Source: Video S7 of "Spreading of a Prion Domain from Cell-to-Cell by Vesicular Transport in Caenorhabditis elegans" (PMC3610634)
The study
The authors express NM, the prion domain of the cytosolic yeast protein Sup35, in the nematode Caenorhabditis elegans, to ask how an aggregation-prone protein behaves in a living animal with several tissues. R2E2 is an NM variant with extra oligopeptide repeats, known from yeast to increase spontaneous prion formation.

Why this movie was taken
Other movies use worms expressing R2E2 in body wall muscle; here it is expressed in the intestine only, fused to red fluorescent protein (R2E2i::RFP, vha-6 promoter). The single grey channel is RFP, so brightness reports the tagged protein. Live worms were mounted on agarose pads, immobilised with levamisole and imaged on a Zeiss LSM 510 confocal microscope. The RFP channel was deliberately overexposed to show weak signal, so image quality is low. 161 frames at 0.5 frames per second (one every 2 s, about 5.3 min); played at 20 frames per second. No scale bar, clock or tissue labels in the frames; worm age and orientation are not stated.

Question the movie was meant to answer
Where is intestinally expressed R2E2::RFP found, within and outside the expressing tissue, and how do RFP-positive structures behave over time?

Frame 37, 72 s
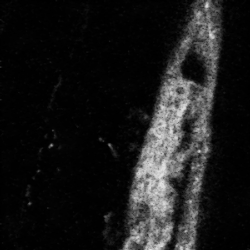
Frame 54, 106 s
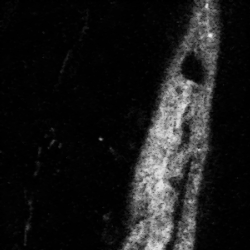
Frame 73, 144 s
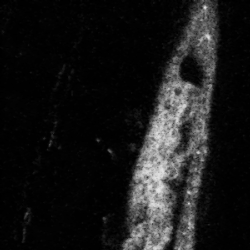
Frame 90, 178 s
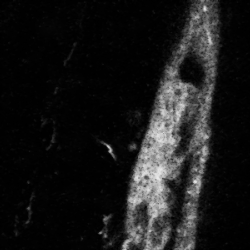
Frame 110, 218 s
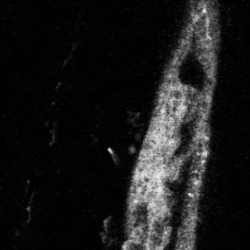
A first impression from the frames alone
The tubule divides and reconnects repeatedly, faster than the slow focal drift. The frames show an abrupt split within one 2 s step at 50 s. They also show a divided form from about 260 s, a continuous strand at 318 s and a reopened gap at 320 s. Drift over tens of seconds fits poorly with the 50 s and 314-320 s steps. Inference: a membrane tubule is pinching and rejoining, or its cargo is moving through a persistent thin neck. If the vesicles holding intestinal R2E2 outside the gut are this dynamic, contents could be mixed and split repeatedly, as a spreading prion-like protein might need. Tilting of the tubule alone remains possible.

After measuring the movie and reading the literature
Tubule gaps come and go; cause undecided
A thin strand of fluorescent prion-like protein beside a worm's gut really does look broken and rejoined several times in five minutes, but this single-slice movie cannot tell whether it is being cut and fused or, as seems somewhat more likely, just moving in and out of the imaged slice.

The deciding test, a fast z-stack with a membrane marker, is not available, and my best substitute proved inconclusive. With comparison frames matched for brightness, the light lost or gained at the main gap events (26, 109, 122, 127) is within normal fluctuation. I have therefore lowered my confidence and withdrawn the claim that light is demonstrably not conserved.

What is seen is clear. In this one strand, just outside the gut and below the coelomocyte outlined in Fig S5, a dark gap opens five times and closes four times. Two of those nine transitions belong to a whole-animal refocus and its recovery. The 50 s event is a thinning over two frames, and the 'continuous' strand at 318 s is only just above background. The first reader was right that the late steps are faster than the drift: at frames 122-125, 159 and 161 the strand changes strongly while its neighbours and the gut do not.

What causes the gaps is untested. Local movement in depth remains my leading inference, at about even odds. The refocus shows that a change of depth alone makes the broken strand look whole. In six of the seven other transitions, total light falls on opening or rises on closing, as a strand leaving or entering the slice would do, but that is only a trend. In four of four transitions dominated by the middle, the ends show no net opposite change, though the noise would allow it. Against this, frame 161 shows the ends brightening as the middle dims, frames 105 and 109 show partial exchange in some windows, and no depth movement was measured directly. Retraction, or two tubules touching and parting, fits frame 161 at least as well.

Tubules carrying R2E2 do change length and lose branches in the muscle z-stack movie, and the paper describes moving tubules with LMP-1 on them in muscle. A repeating gap at one point was found by eye in none of three other movies. The nearest paper opened reports division and fusion of tubular lysosomes in fly muscle. If proved here, what would be new is repeated cycling at one point in a worm tubule with prion-like cargo. The strand's membrane identity and host cell are also unknown, and mixing or splitting of cargo is speculation.

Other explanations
Extension and retraction of one tubule, or two tubules touching and parting: about 27%. For: 160-161, where both ends brighten as the middle dims; R2E2m::RFP tubules in S4, a z-stack movie in muscle, change length and lose side branches. Against: little net gain in the ends at 26, 109 and 127, but noise is too large to exclude it.
Membrane fission and re-fusion: about 13%. For: described for tubular lysosomes in fly muscle. Against: repeated cycles at one site needed; no marker or depth; signs of light change favour section loss only weakly.
Cargo moving through a persistent neck: about 6%. For: partial exchange at 105 and 161. Against: no overall reciprocal relation, rho 0.12, null -0.25 to 0.26.
Raster distortion from fast motion within a frame: about 3%, for sharp offset gaps at 91-92 and 124; cannot explain long gaps.
Bleaching, noise, duplicate or spliced frames: about 1%; not supported by checks.

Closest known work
PMC4574298 (Johnson 2015; passages opened) is the nearest: tubular lysosomes in Drosophila muscle extend, retract, divide and fuse in time-lapse. Left as new, if fission were proved: the same in a worm, outside the gut, with prion-like cargo, repeatedly at one point.
PMC3610634 (source; opened): same field and construct; moving tubular vesicles; gap cycles not described in passages read.
PMC10501908 (passages opened): dynamic tubular lysosomes in C. elegans gut; no prion cargo or single-tubule cycles in passages read.
PMC5345728 (abstract opening only): lysosomes fuse and re-form through a cut membrane bridge.
PMC4958257 (abstract opening only): Sup35 NM in extracellular vesicles of mammalian cells.

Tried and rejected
Pure stage or animal drift: explains slow fading and the refocus at 88-93, not 122-126 or 158-161. Total brightness against bridge (high-passed rho 0.41) is partly trivial; the ends alone give rho 0.08, p 0.33, which does not support section loss along the whole strand. Quiet-frame threshold of 1053: withdrawn, because brightness-matched frames give 2414 over 3 frames; at 3 frames only the changes at 90 (refocus) and 160 exceed it. At 1 frame, only 90 exceeds its limit. Weak rhythm of about 14-20 frames after refocus (autocorrelation up to 0.24): not seen in the first half, not pursued. Gut edge beside the coelomocyte was unreliable in two bands (sd 4-6 px) and ignored.

